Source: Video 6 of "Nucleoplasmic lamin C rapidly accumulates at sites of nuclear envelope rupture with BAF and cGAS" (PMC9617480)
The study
The authors use a 405-nm laser to rupture the nuclear envelope at one small spot in living cultured mouse embryonic fibroblasts, and film how nuclear lamins and other proteins behave afterwards.

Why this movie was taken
It follows three proteins together in one wild-type fibroblast, chosen because its cGAS is mainly in the nucleus (in other cells it is mainly cytoplasmic). Three grayscale panels show the same field. Top left: sfGFP-DARPin-LA6, a probe that binds lamins A and C. Top right: cGAS-sfCherry, a DNA sensor. Bottom left: Halo-BAF, a DNA-binding protein that also binds lamin A/C, seen with a far-red Halo dye. The bottom right is empty. The yellow arrowhead marks the laser target, a 2-µm spot at the nuclear edge, irradiated for 10 s after the first image. Confocal images about every 10 s; the printed clock runs from 0 to 6 min 10 s. Scale bar 5 µm.

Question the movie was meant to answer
Does the signal of each of the three proteins change at the laser-targeted spot or elsewhere in the cell, and if so when and how?

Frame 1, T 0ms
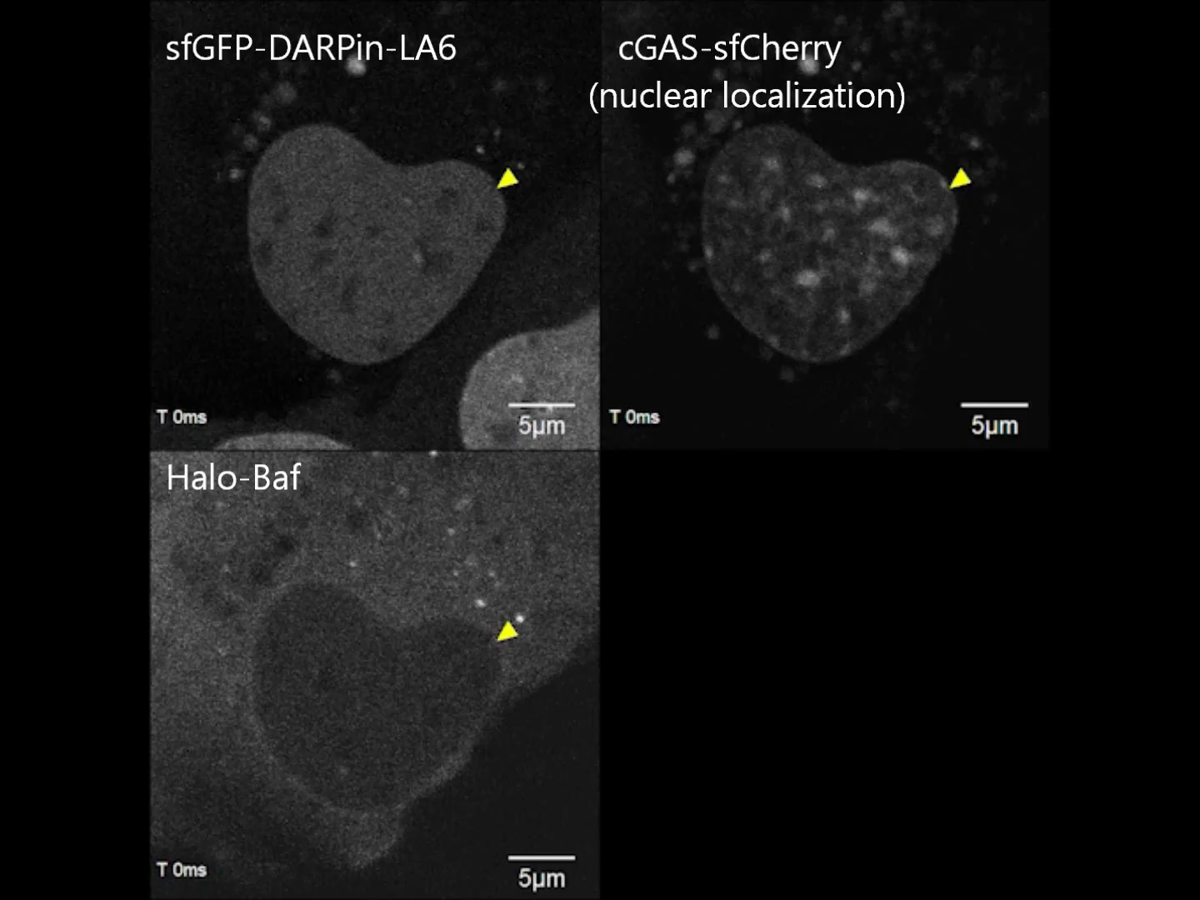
The nucleus is still sealed, and its envelope keeps the nuclear and cytoplasmic proteins apart. Two membranes surround the chromatin, supported from inside by a lamina of A-type and B-type lamins; a smaller pool of lamin A/C is dissolved in the nucleoplasm. The DARPin probe fills this nucleus fairly evenly, without a strong rim, so it probably reports nucleoplasmic lamin A/C together with unbound probe. Darker patches that exclude it are also poor in cGAS, so they are probably nucleoli rather than dense satellite chromatin.

cGAS, which normally senses misplaced DNA, is already inside this nucleus, with a faint rim and many bright foci. These are probably chromocenters, the compact satellite DNA of mouse nuclei, so cGAS appears to be held on chromatin. BAF shows the opposite distribution: it is brighter in the cytoplasm than in the nucleus, with at most a faint accumulation around the nuclear edge. This cytoplasmic BAF has little access to the nuclear DNA while the envelope is closed.

The laser will open the envelope at the nuclear edge, exposing chromatin to the cytoplasm. The experiment asks whether BAF, lamin A/C and cGAS gather there, and in what order. BAF and the lamin probe are not enriched at the target; cGAS has a small focus of its own on the nuclear rim there, so some of it sits at the target before any injury.

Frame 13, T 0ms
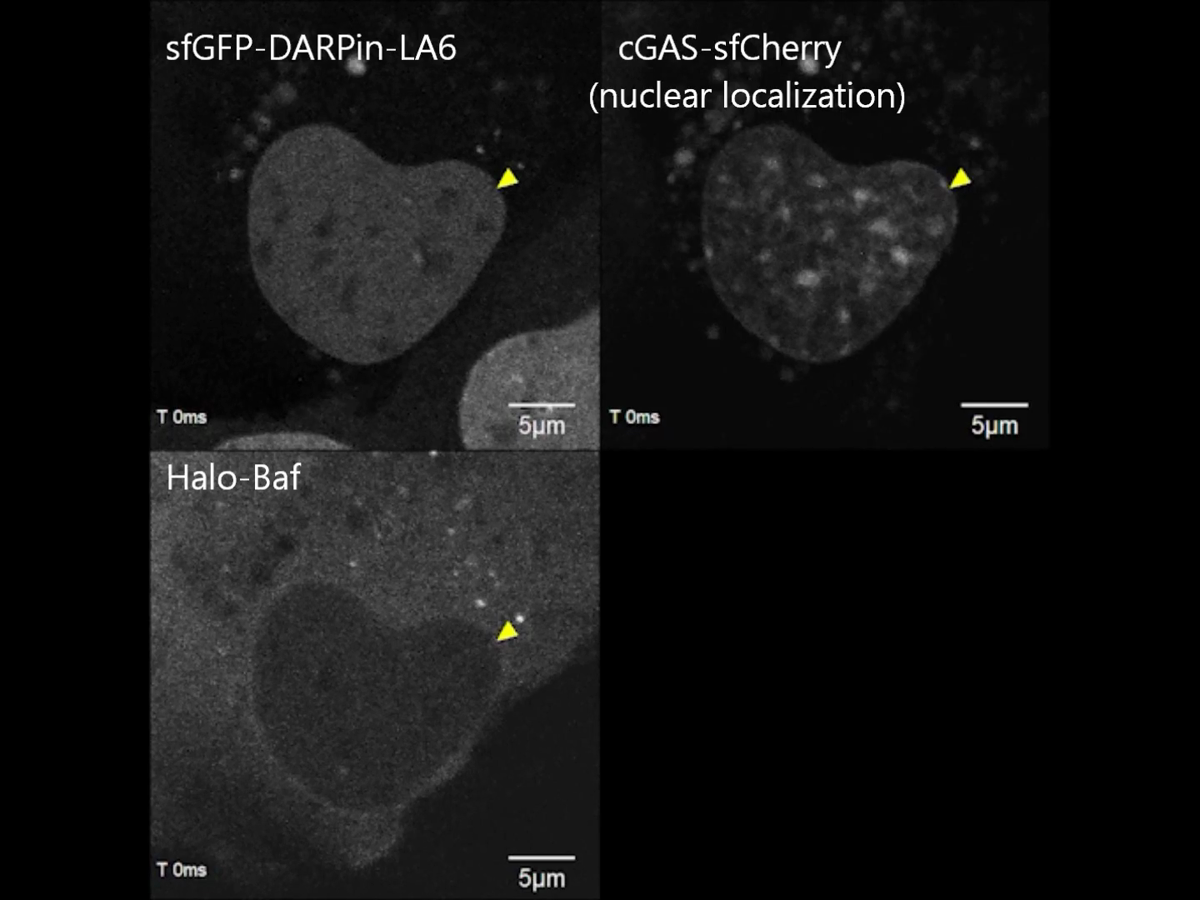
The cell has not yet been challenged: the clock still reads zero, so this is the same pre-irradiation moment held on screen, and no biological time has passed. BAF is still largely cytoplasmic, the lamin A/C probe still fills the nucleoplasm, and cGAS still marks foci inside the nucleus, including the small rim focus at the target. Because the image is repeated, its sameness does not show that these distributions are stable over time; it only confirms the starting state against which the first image after the laser should be judged.

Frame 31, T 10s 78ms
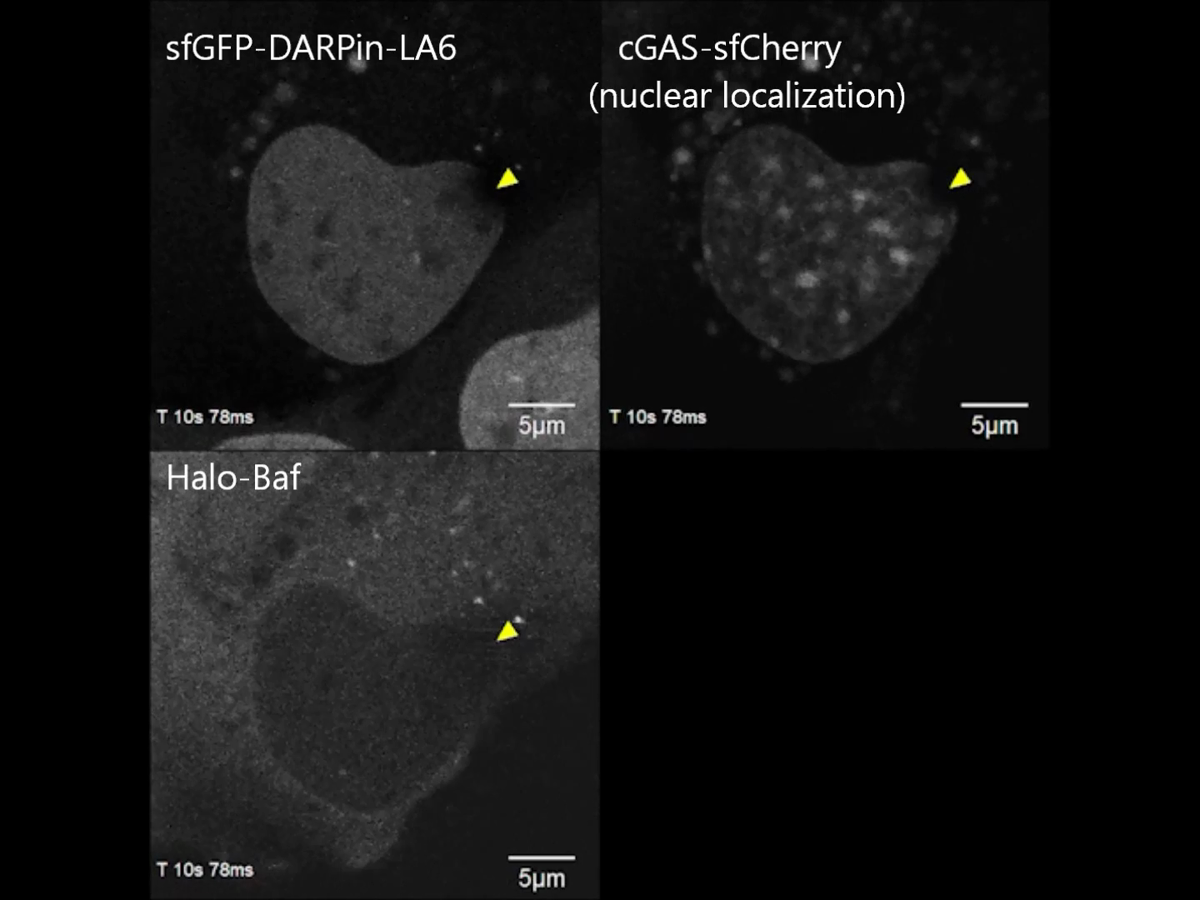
The laser is rupturing the nuclear edge, and the cell shows no visible repair response yet: lamin A/C probe, cGAS and BAF all lose signal at the target, and none gathers there. Shared loss points mainly to photobleaching by the 405-nm light, so it cannot by itself prove that the proteins left or that the envelope is open. Fine streaks across the target in the BAF image suggest that the exposure overlapped this scan, so the loss may not be complete.

The shape of each loss hints at mobility. cGAS has the most confined gap, down to half its signal within about 1 µm of the target, while its foci elsewhere persist, as expected if it is held on chromatin; the rim focus at the target is gone. The DARPin probe fades gradually into the nucleus, and BAF dims across both the cytoplasm and the nucleus beside the target, so the boundary there blurs, probably because bleached molecules of both diffused during the exposure.

The envelope has probably been breached, yet the nucleus keeps its overall shape, with no obvious spill of DARPin or cGAS into the cytoplasm and no clear BAF entry. Any later rise at the target must be judged against this bleached state, since unbleached molecules will also refill it by diffusion.

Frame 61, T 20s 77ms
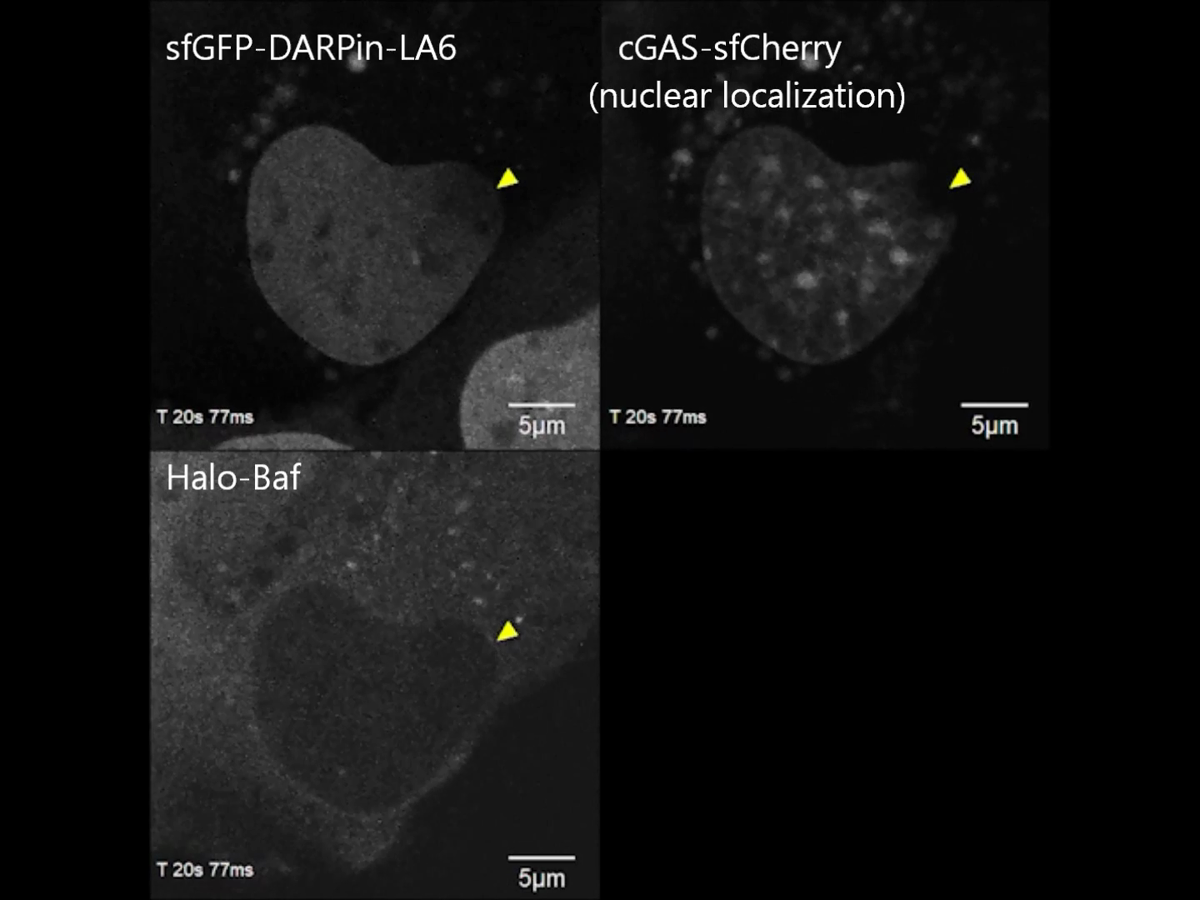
Mobile proteins are refilling the irradiated region by diffusion, while cGAS is not: its gap has instead deepened and widened. Half of the cGAS signal is now missing out to roughly 2.4 µm into the nucleus, against about 1 µm in the previous image. The exposure probably continued after that scan, and some loosely held, bleached cGAS may have mixed inward. Its foci further away stay in place, which supports most of it being held on chromatin.

The DARPin probe has returned to the deep gap at the nuclear edge, leaving a shallow dim zone that reaches further inward. The rest of this nucleus is dimmer while the unirradiated neighbour stays bright, so bleached and unbleached molecules are probably mixing, though some probe leaking out through a breach could add to the loss.

BAF has evened out in the cytoplasm beside the target, so the nuclear boundary there stands out again. Its signal has also fallen by about a fifth inside the nucleus, so the small nuclear pool is probably mobile as well, although out-of-focus cytoplasm may contribute. Neither BAF nor the lamin A/C probe is clearly enriched at the target. Refilling alone is not recruitment: a repair response would have to raise signal above its surroundings.

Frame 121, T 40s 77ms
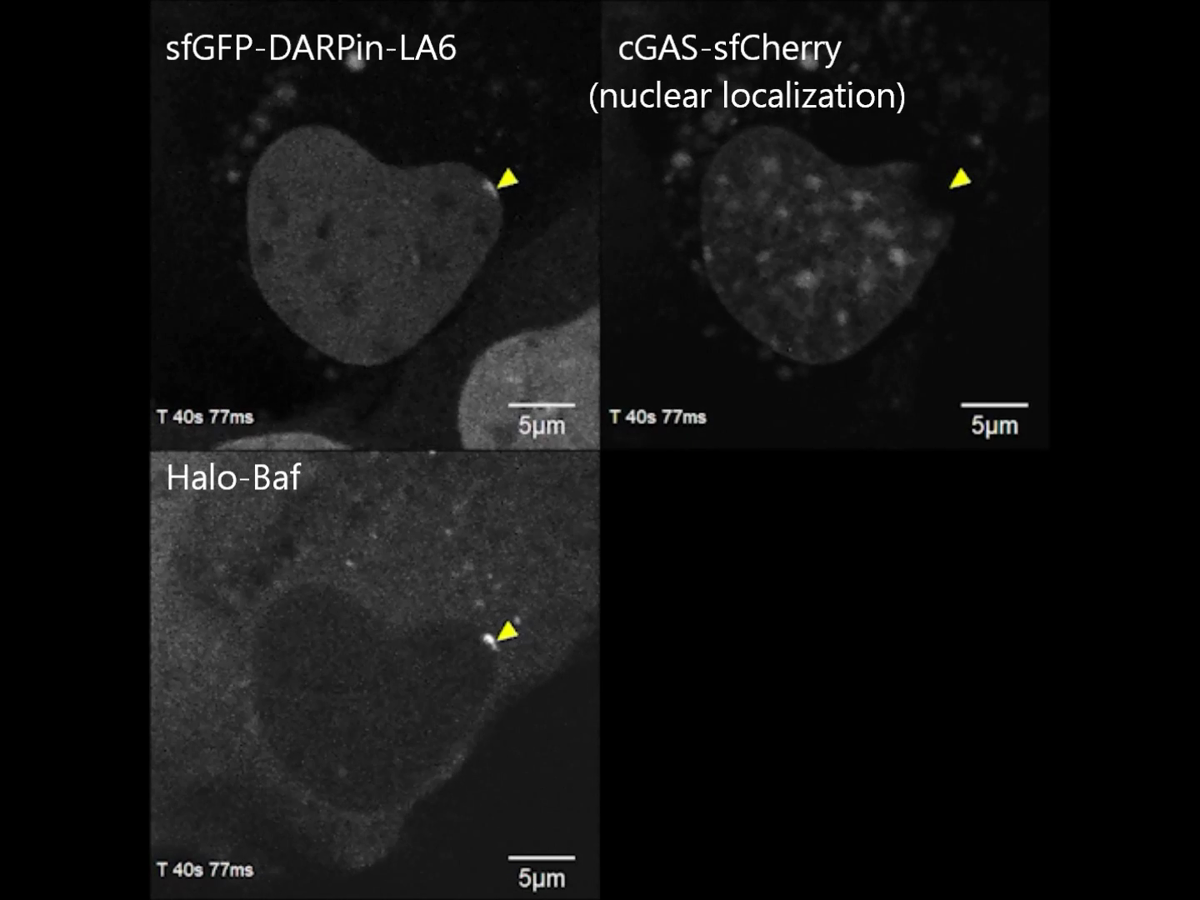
The cell now mounts a local response: BAF and lamin A/C gather at the injured nuclear edge. Both first stand clearly above their surroundings at 30 s, but unequally: BAF is already about four times the cytoplasmic level at its brightest, while the DARPin probe is a faint streak less than twice the nucleoplasmic level. By 40 s BAF forms an intense compact spot, and the probe a weaker short patch, about three times its surroundings, along the same edge. This is recruitment rather than diffusive refilling, which has meanwhile nearly erased the probe's dim zone.

BAF probably comes from the cytoplasm and binds chromatin exposed through the breach, the best evidence so far that the envelope opened. Because BAF also binds lamin A/C, it could capture mobile nucleoplasmic lamin as that diffuses past; in other work on these fibroblasts the early probe signal is attributed to lamin C, since lamin A arrives much later (PMC11645434). BAF's steeper rise fits that order, but 10-s sampling does not show which arrives first.

cGAS stays depleted at the target and its foci hold their places. Probably most of it is held on intact chromatin, leaving little free to move in, although bleached cGAS already there would be invisible.

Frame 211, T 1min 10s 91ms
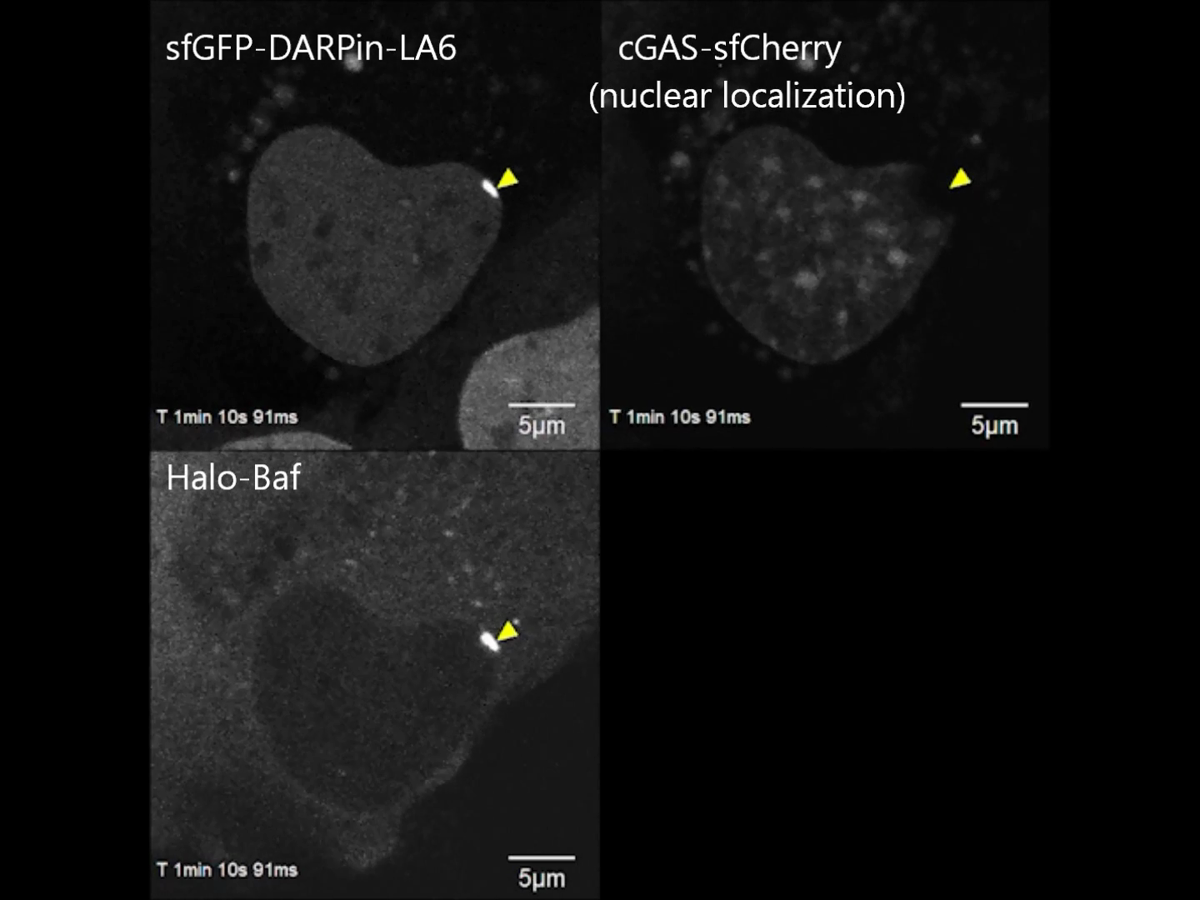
The nucleus is building a dense patch of BAF and lamin A/C over the injured site. Between 40 and 70 s the DARPin-labelled lamin grows steadily from a faint streak into an intense short bar along the nuclear edge, while the BAF spot thickens and lengthens into a matching bar. The lamin is probably supplied by the nucleoplasmic pool, which remains evenly spread elsewhere, and BAF by the cytoplasm.

The lamin patch becomes prominent after BAF is already intense, which fits BAF acting as a scaffold that captures lamin, but different display contrast could produce the same lag. BAF stays confined to the edge and the nuclear interior remains BAF-poor, so incoming BAF is probably trapped on the first DNA it meets. In other work, BAF at ruptures also recruits LEM-domain proteins and membrane; resealing is not visible here.

cGAS still shows no accumulation and its gap persists, supporting slow exchange of the chromatin-held pool.

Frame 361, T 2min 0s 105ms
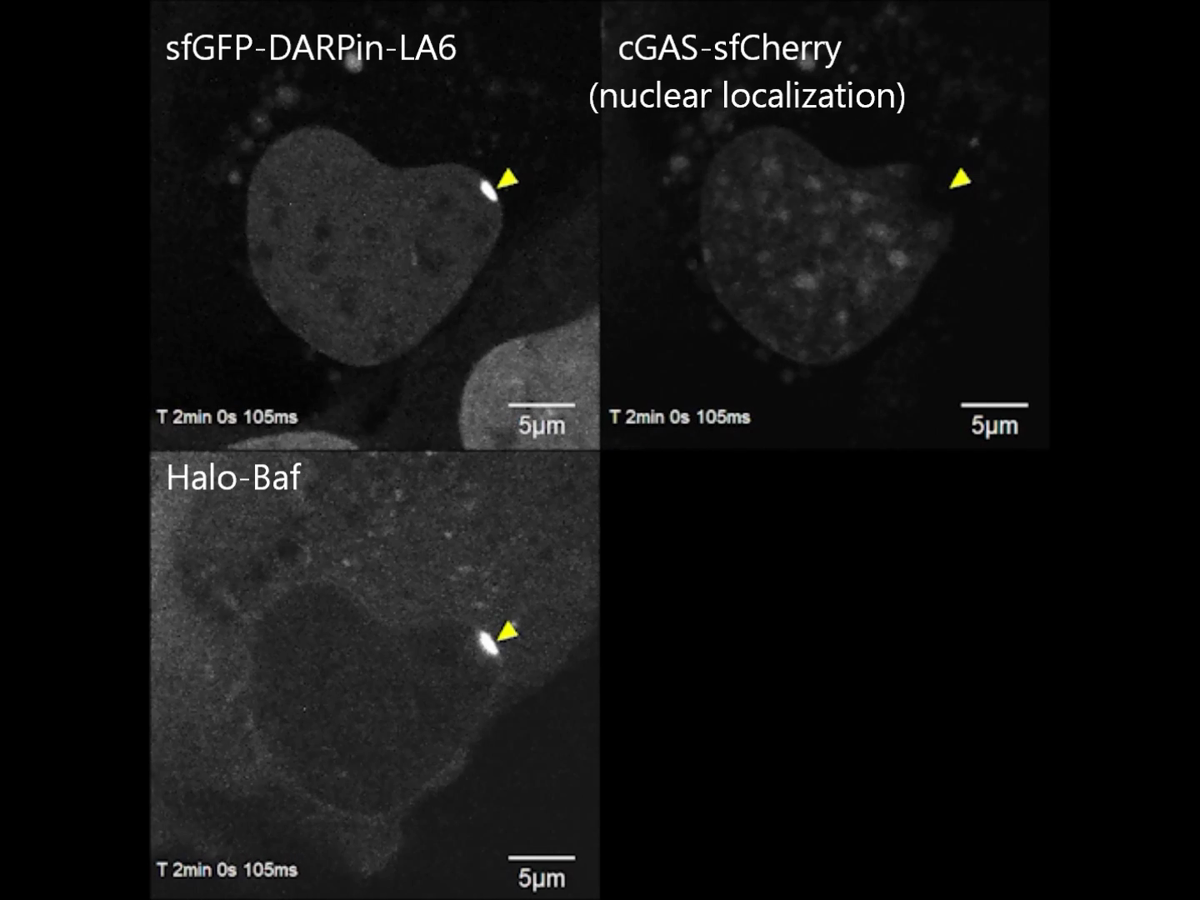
The repair patch is still being built, but it stays on the same short stretch of nuclear edge. Between 70 s and 2 min the DARPin-labelled bar and the BAF bar both thicken and lengthen, each gaining roughly a third or more in bright area, with most of the gain early. Lamin A/C and BAF are therefore probably both still being added, at a slowing rate. Both patches look saturated, so changes in their true intensity are hidden.

The lamin bar is about 1.9 µm long and the BAF bar slightly longer, about 2.2 µm, close to the size of the laser target, which suggests that their binding sites are limited to the injured chromatin and envelope. BAF still does not fill the nucleus, although a faint glow is beginning around its bar. It may be held at the first DNA it meets, or the hole may be narrowing or closed, but no marker here reports membrane sealing.

cGAS still does not gather at the rupture. Its gap persists at two minutes, with no real refilling, and the mild dimming of its foci elsewhere is probably imaging bleaching rather than release from chromatin.

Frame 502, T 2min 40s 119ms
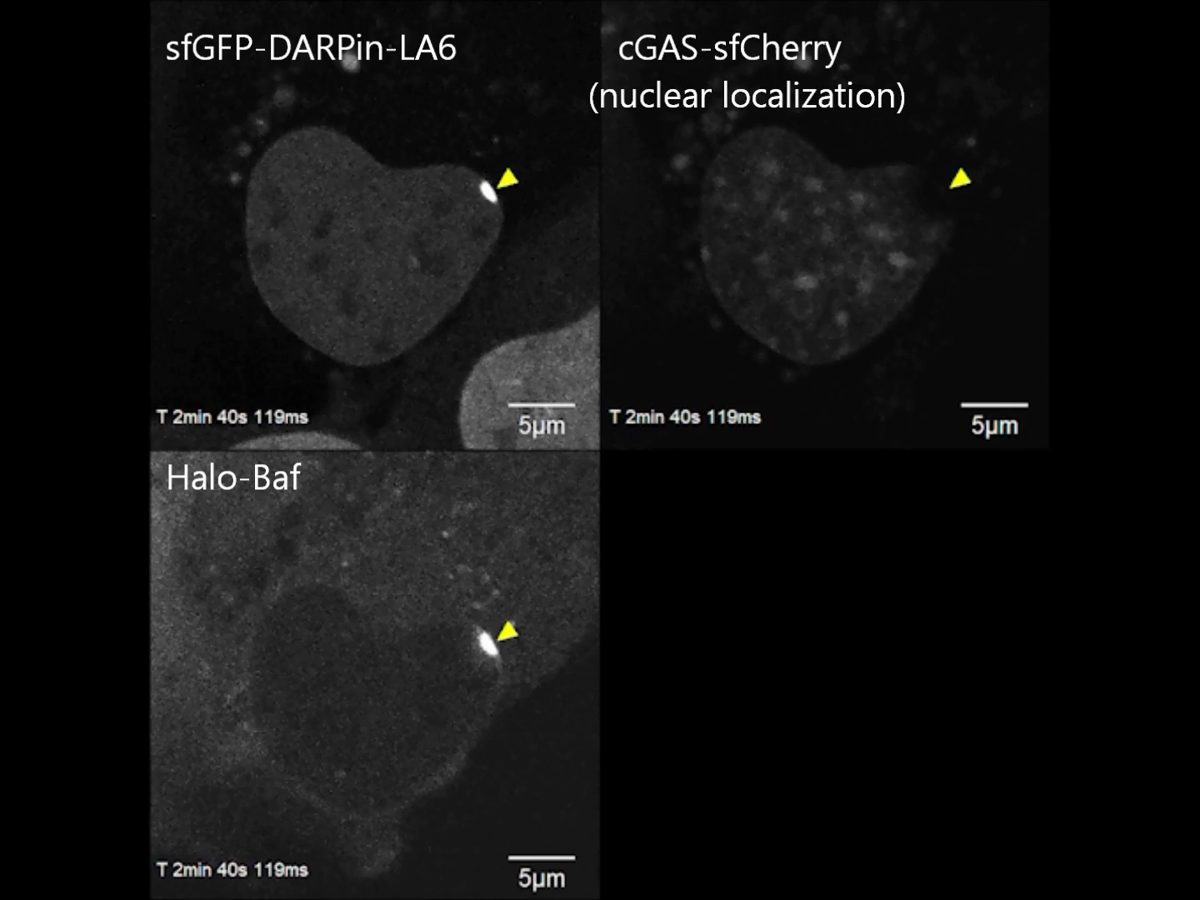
The repair patch has reached a near-steady size, but its BAF component is no longer so sharply confined. The DARPin-labelled lamin A/C bar keeps its length and position, while BAF develops a faint fringe around its bar, most clearly in the last 20 s. The fringe extends about 1 µm past the ends of the bar along the nuclear edge and also fades inward into the nucleus, with no lamin counterpart. Some BAF is therefore probably binding, or exchanging onto, chromatin and envelope proteins next to the injury. Glow from a very bright, saturated bar could also produce much of it, because the fringe is not restricted to the envelope.

The lamin patch keeps sharp borders, perhaps because lamin is assembling there, although saturation would hide turnover in both bars. Away from the bar the nuclear interior remains BAF-poor. cGAS still does not accumulate, and its persistent gap further supports slow exchange of the chromatin-held pool.

